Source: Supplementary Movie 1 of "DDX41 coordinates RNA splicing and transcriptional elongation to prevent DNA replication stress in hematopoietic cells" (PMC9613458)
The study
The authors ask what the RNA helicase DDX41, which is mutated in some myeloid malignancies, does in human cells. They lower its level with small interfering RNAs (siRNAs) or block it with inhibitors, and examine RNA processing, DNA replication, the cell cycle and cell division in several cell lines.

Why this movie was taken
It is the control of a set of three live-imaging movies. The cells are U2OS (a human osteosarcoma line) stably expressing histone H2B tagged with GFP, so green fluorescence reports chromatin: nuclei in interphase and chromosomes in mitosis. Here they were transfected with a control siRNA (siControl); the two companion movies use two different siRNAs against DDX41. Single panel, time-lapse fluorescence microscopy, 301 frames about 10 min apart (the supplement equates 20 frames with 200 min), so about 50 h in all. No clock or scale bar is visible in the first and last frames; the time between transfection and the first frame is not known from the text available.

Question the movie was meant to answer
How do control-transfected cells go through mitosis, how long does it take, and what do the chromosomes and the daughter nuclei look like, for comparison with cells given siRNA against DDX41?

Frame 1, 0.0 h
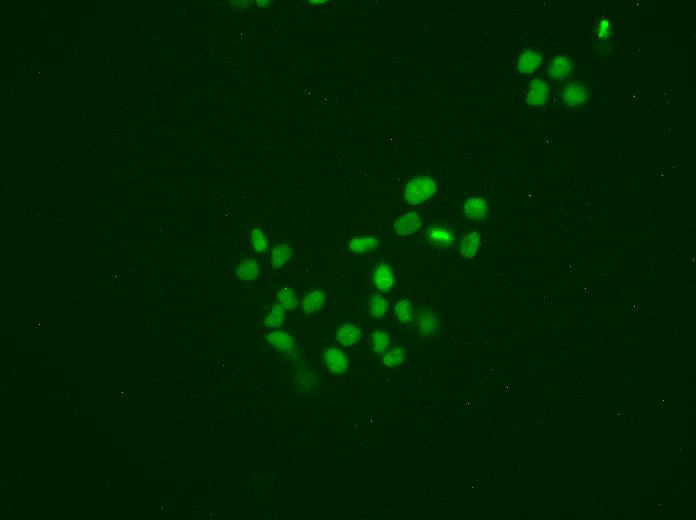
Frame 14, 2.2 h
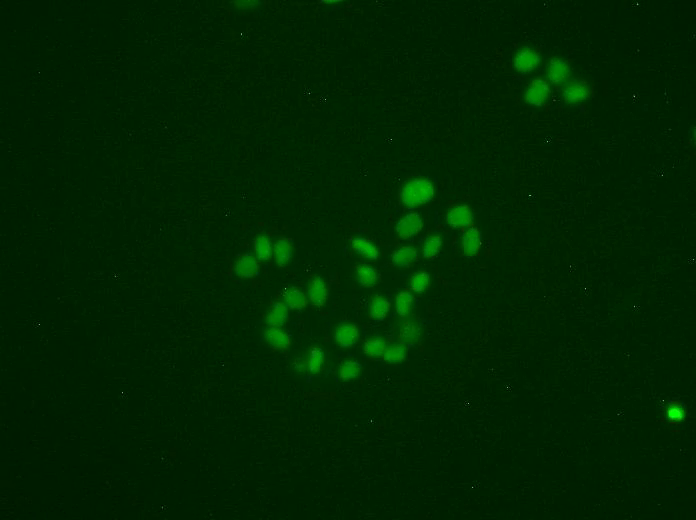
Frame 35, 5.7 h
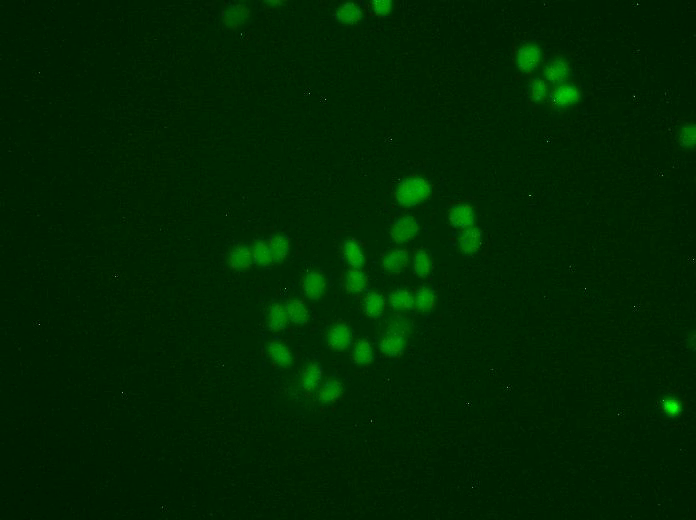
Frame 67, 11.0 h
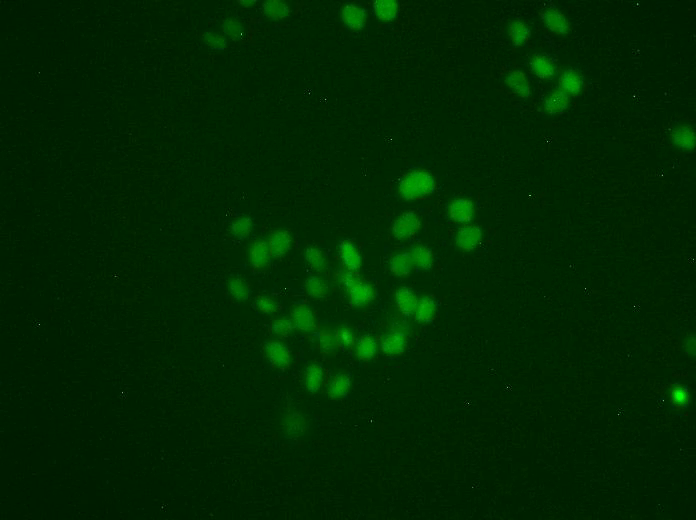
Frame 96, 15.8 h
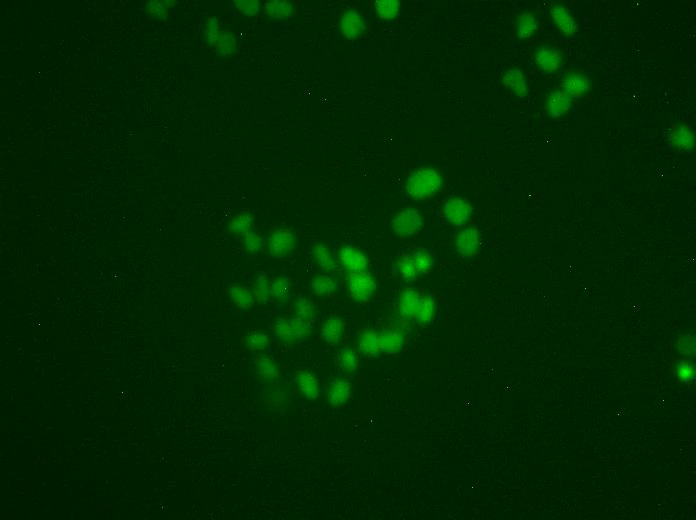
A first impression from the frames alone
None of the six daughters born in the first 1.5 h is seen to complete another normal division. Following these lineages, both daughters of the 0.3-h division collapse at about 14 h. The outer 1.0-h daughter condenses at 26.7 h without two clear daughters. The other 1.0-h daughter probably becomes a dim, mottled body beside the bright central nuclei. One 1.5-h daughter collapses at 28.8 h, and its sister stays in smooth interphase for about 48 h. In contrast, both daughters of the 6.8-h division divide again. Cells in mitosis around transfection or the start of imaging may be especially vulnerable, for example because nuclear envelope breakdown lets transfected material reach chromatin or because mitotic cells are light-sensitive. With six cells from three families in one field, chance or clonal weakness is also possible. The notes treat these fates one by one and do not connect them to time of birth.

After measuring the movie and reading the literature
Cells born early on film rarely divide again
In one control movie of human cancer cells, none of the six cells born in the first 1.5 hours divided normally again, but only 2 of 16 cells born 7 to 17 hours in did either, so early birth is not needed to explain the lack of division, although the six do seem to end badly more often.

What is missing comes first. There is one control field, no low-light or unilluminated control, and no marker of damage or death. The cause of what follows is untested, and the two knockdown movies could not test it.

The movie shows U2OS cells with glowing chromatin after a control siRNA. The first reader saw that six daughters born in the first 1.5 h never divide normally again, and proposed that mitosis near transfection or first light makes cells vulnerable.

The observation holds, 0 of 6. The anaphases are at frames 3, 7 and 10. Both daughters of the first condense together at frames 83-86 without dividing and later fade. One daughter of the second dims at frames 58-65; its sister rounds up at frame 161 but spreads into a diffuse body while the founder beside it divides. One daughter of the third collapses at frame 173, and the other stays in interphase to the end. The dimming cell's identity is uncertain for frames 66-98; a swap would make the count 1 of 6.

The interpretation is not supported. Filming began 48 h after transfection. The contrast was also selective: of 16 daughters from eight later divisions, only the two from the 6.8-h division divide again, though all were watched for 33-43 h. By contrast 15 of 17 founders divide, one of them three ways, and so do all four that are newborn-sized at frame 1. In this colony the split is between founders and film-born cells, not between early-born and later-born ones.

Some results go against this reading. Five of the six end badly, against about four clear and up to six possible of the sixteen, so death may be commoner in the earliest-born; the p-value runs from about 0.02 to 0.15 with the scoring, and only three families are involved. One newborn-sized founder took about 40 h to divide, so some undivided cells may be slow.

The nearest paper I opened reports daughters arrested by damage inherited from their mothers (PMC5364389). Others report alike sisters (PMC6299096) and harm to mitosis from blue light (PMC10620154). What remains is a count in one field.

The passages and figures I read do not discuss it. Supplementary Figure S3A shows a bright body matching one collapsed control cell, without comment; Figures 3 and 5 show no live lineages. The practical point is modest: this control field should not be assumed to cycle normally throughout.

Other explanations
1. Mitosis coinciding with transfection (under 2%): 0 of 3 divisions did; all came 48-49.5 h after it.

2. Mitosis coinciding with first illumination (about 15%). For: 5/6 bad ends versus about 4-6/16. Against: 2/16 later daughters redivide, no better than 0/6; all three mothers completed anaphase; bad ends come about 9-27 h later. Not testable without a light control.

3. Chance or weak families (about 18%). For: only three families, and A1 and A2 collapse together. Against: 2/22 across eleven families is too general for a weak few, though all are one colony.

4. Tracking error as the source of the 0/6 count (about 5%). Only B inner is ambiguous; swapping gives 1/6, which changes nothing.

5. Slow cycling with censoring: may apply to C2 (48.5 h) and some later daughters. Redividing film-born cells took about 27-29 h, but founder 10, newborn-sized at f1, took about 40 h, so some of the 14 may simply be slow.

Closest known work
Nearest opened: PMC5364389. In unperturbed cells, damage in the mother's S phase raises p21 and arrests daughters in G1 (21% of G1 cells; sisters often alike). Same: arrest after a completed mitosis without added damage. Different: non-transformed cells, p21 measured, arrest without collapse, lower frequency.

PMC6299096 (opened): sister division times correlate 0.73, death times about 0.64 (HCT116; deaths after cisplatin). Same kind as A1/A2.

PMC10620154 (opened): strong 488-nm light prolongs mitosis in H2B-mNeonGreen RPE1 cells. Different: no daughter redivision.

PMC10359942 (abstract only): glucose-starved mothers finish their cycle, and daughters predominantly become quiescent if withdrawal began in G1. Closest pattern, different stress.

PMC8718804, PMC12738901 (abstracts only): phototoxicity.

Left as new: only the count in this one field, 2/22 film-born against 15/17 founders. Checks found nothing on birth time relative to transfection or first light.

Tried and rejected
- Automatic tracking broke into 679 tracks; used only as labels, lineages read by eye.
- Bright-event detector missed known divisions and merged bleaching and deaths; counts not used.
- Knockdown movies: no clean early pair to follow.
- Upper-right group: founders divide around f30-46, no later division seen in four-frame steps, but cells touch and leave the frame; not counted.
- A collapse as mitosis: rejected, condensed about 40 frames without plate or anaphase.
- Corrected on recheck: founder 5 divides three ways, so it is not a normal division; later bad ends are about 4 clear, up to 6, rather than 5-6.

